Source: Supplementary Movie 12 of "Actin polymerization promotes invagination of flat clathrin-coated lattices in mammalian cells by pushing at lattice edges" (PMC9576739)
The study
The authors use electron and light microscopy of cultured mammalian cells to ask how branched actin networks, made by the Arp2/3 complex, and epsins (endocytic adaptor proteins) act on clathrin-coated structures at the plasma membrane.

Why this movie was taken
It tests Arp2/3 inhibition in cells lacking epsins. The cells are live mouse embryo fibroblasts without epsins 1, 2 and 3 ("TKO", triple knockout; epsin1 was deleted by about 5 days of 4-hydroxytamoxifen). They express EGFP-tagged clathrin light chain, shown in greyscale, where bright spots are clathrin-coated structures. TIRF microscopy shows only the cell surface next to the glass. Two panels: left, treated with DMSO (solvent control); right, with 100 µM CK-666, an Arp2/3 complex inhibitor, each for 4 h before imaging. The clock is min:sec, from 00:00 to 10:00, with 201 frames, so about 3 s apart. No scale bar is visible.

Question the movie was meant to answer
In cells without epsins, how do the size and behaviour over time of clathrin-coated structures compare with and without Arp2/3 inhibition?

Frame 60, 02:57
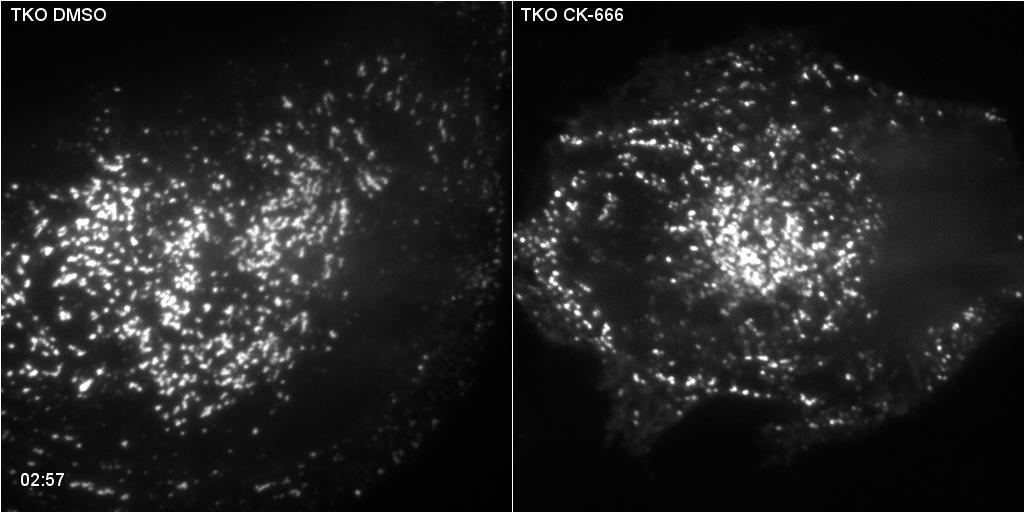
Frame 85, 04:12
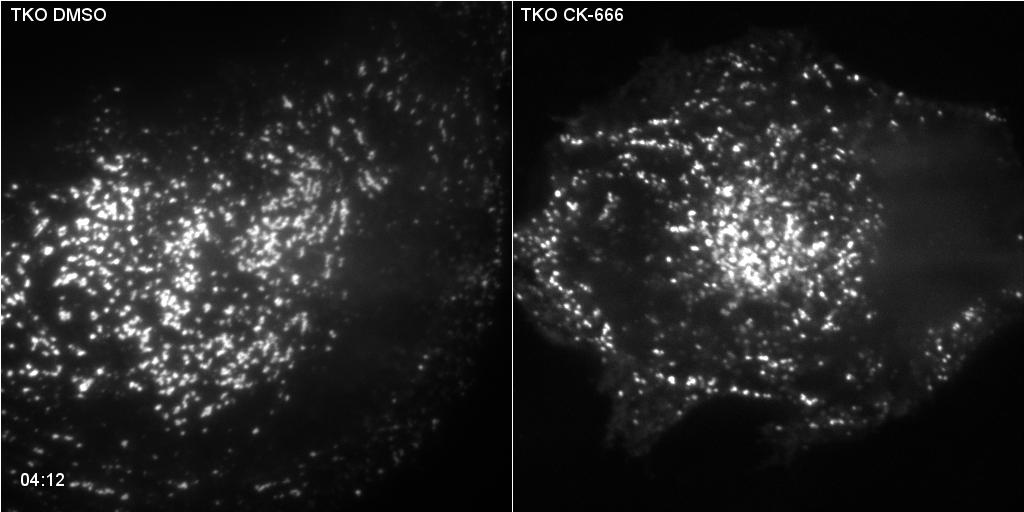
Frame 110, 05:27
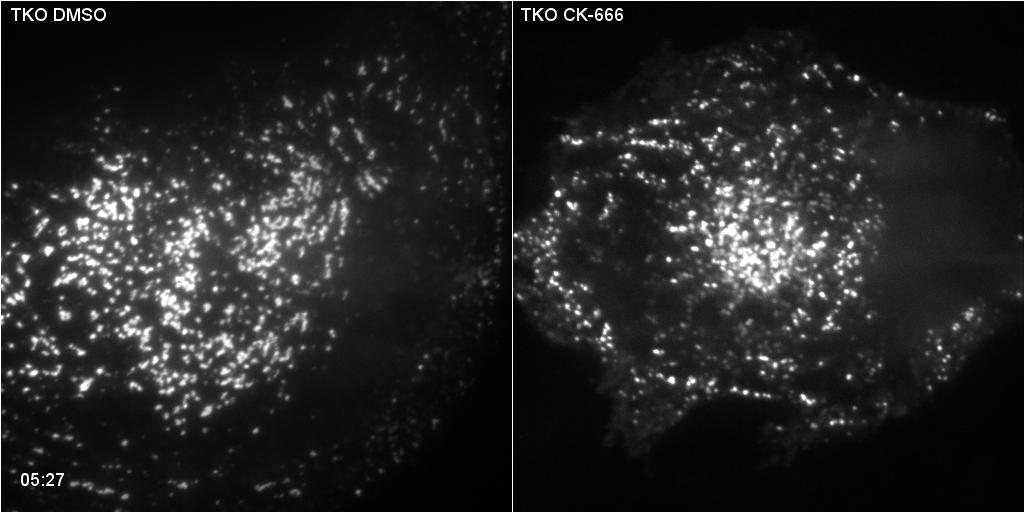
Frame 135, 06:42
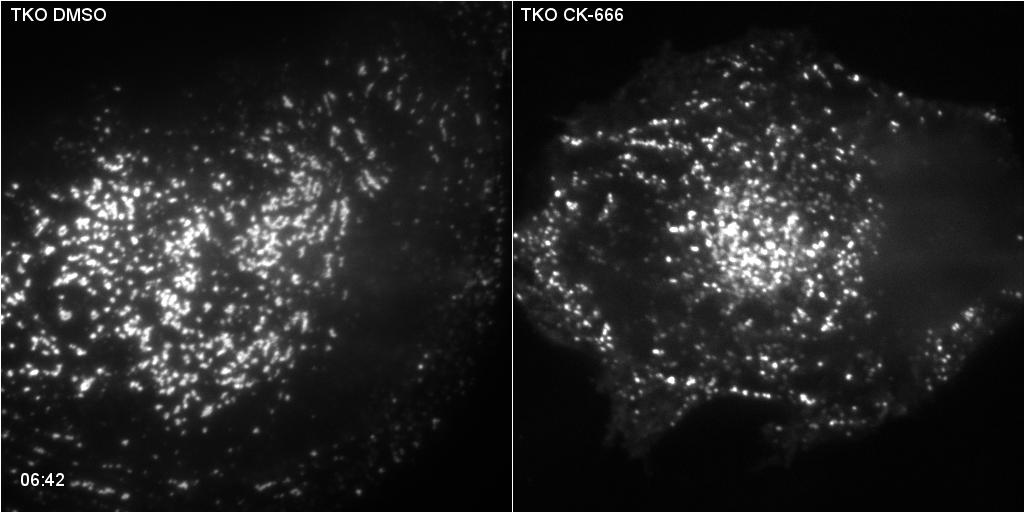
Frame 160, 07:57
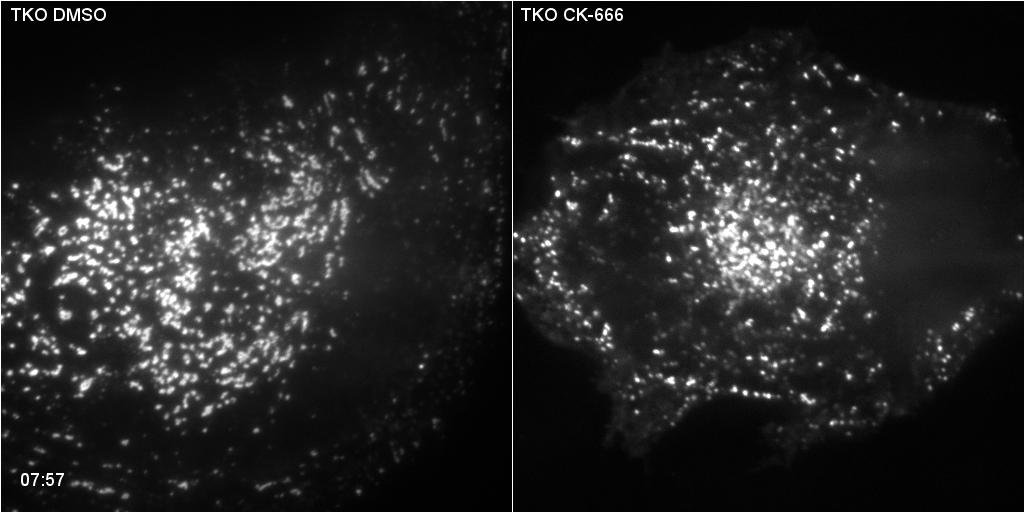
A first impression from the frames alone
Parallel clathrin bars appear to reorganise into a closed ring in a cell whose coats are otherwise static. Seen: a small group of coats at the outer end of this patch looks boxy at the start and like short parallel bars around frames 58-81. From about frame 121 it looks more like a bar beside a ring, and the ring is clearest around frames 149-201. The notes call the DMSO shapes unchanged, so this would be an exception. Known: clathrin exchanges within lasting coats, and large lattices can lose clathrin or bud pits from inside. Inference: a lattice that cannot leave could still rearrange over minutes, for example by neighbouring stalled coats joining at their ends or by the centre emptying while the rim stays. If so, epsin loss would block departure but not slow reshaping. The ring is near the resolution limit, so a small focus or height change could mimic it.

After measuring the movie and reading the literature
Faint clathrin loop fills in and rounds up
In one cell lacking epsins, one lopsided clathrin loop that was already there at the start brightened on its weak side and became rounder over ten minutes, an amount of brightening that about one in nine coat spots in the same cell exceeds.

What could not be tested comes first. Nothing here shows whether the ring is one clathrin lattice, what drives its change, or whether losing epsins matters: it is one coat group in one cell. The search for similar events is also weak. It finds 37 of 40 artificial rings that close a full gap, but only 1 of 40 that start half closed, as this one does.

The reader saw parallel clathrin bars become a closed ring. The structure is real: at the outer edge of a dim patch, a loop about 1 um across lies beside a straight bar. After correcting about two pixels of drift, the change is milder than described. The loop is present from the start: averages of the first 20 frames show two limbs with a dip between them (164, 92, 104), and a separate detector finds a closed minimum in the first ten frames. Around frames 41-80 it looks hook-like, which probably gave the impression of bars. Later the weak east limb brightens by 54 to 83%, depending on the measure, against 19% for the west limb. A spur fades and the outline rounds, mainly after frame 140. The limbs stay within one pixel of their first positions, so no coat visibly travels and joins.

Emptying of the centre is contradicted, because the hole brightens from 48 to 72 above background. The hole-to-rim ratio falls only slightly, because the rim rises faster. Filling of the rim is supported as a change in light. Focus is an unlikely main cause: isolated coats are equally wide at start and end (102 coats), and the east limb does not follow its neighbours' fluctuations. A height change at that limb alone is not excluded.

The claim of an exception fails. Early-to-late similarity is ordinary (24th percentile of 980 patches), and 69 of 595 coat peaks in the cell brighten more than the east limb, including 7 of 100 nearby.

The paper shows this cell's first frame in Fig. 7c and measures coat area and persistence. Its kymograph line misses the ring, and its text and supplementary legends mention no reshaping in epsin-less cells. The nearest known result is that plaques in HeLa cells show large fluctuations in shape and density (PMC5511353). Arrested coats in epsin triple knockouts are also known (PMC4161027).

The best reading is ordinary gain and loss of clathrin signal in a long-lived coat that was already loop-shaped. What remains is one example in a cell without epsins, of low interest.

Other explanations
(1) Neighbouring stalled coats join into one lattice: about 10-15%. For: weak rim points fill late. Against: no coat travels; the early loop is already closed at low contrast; optical continuity is not lattice continuity.
(2) Emptying of the lattice centre: <3%. The hole brightens from 48 to 72. Hole relative to nearby coats also rises, 0.68 to 0.89. Only the hole-to-rim ratio falls slightly (0.61-0.64 to 0.58-0.61 at most times, Spearman -0.54), because the rim rises faster.
(3) Focus, height or display effect: about 5% as main cause. For: nearby coats rise 14% overall, the hole moves with the east limb (r=0.80; blur spill would also do this), and width of round coats reaches 1.76 px in one block. Against: their width is 1.71 px at the start and 1.72 px at the end (n=102), and east-limb fluctuations do not follow nearby coats (r=-0.14). A height change confined to the east limb is not excluded.
(4) One unremarkable coat picked among hundreds: compatible with the main reading (69 of 595 rise more).
(5) A small separate coat arriving beside a C-shaped one: about 10%, overlapping with the main reading; the east limb has a transient bump near frames 65-80.

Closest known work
Nearest: PMC5511353 (opened). In live TIRF kymographs of HeLa cells, plaques show 'quick and large fluctuations in shape and density', some breaking up. Same: in-place change of long-lived coats. Left as new: one resolved loop in one epsin-less cell; no new principle.
PMC2731173 (opened): clathrin and AP-2 signal fluctuates during plaque life, and auxilin may drive exchange. Differs: no resolved shape; epsins present.
PMC4161027 (opened): epsin TKO fibroblasts, arrested pits in small clusters, continuous kymograph lines. Same genotype; no reshaping in the passages read.
PMC9532848 (opened): 100-200 nm TIRF-SIM rings of single pits, and giant pits that split. Differs: the present ring is about 1 um.
PMC13012621 (search result only, not opened): modelled growth and shrinkage of flat lattices after EGF.

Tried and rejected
A first automatic choice of the hole fell on the rim; discarded and redone. Three-Gaussian fits did not converge reliably; replaced by interpolated peaks. A hook-shaped group at x~385, y~180 was checked as an alternative target and stays open and nearly unchanged. The ring census was tested with injected rings and is blind to half-closed starts (1 of 40), so its negative result was downgraded. A comparison of how often coat spots halve or double (TKO DMSO 11% of 595, TKO CK-666 43% of 621, DKO DMSO 75% of 540, DKO CK-666 0.7% of 136) is one cell per condition with different crowding and brightness, so no conclusion about epsins or drug is drawn; it only shows that the measure detects change where change is visible.

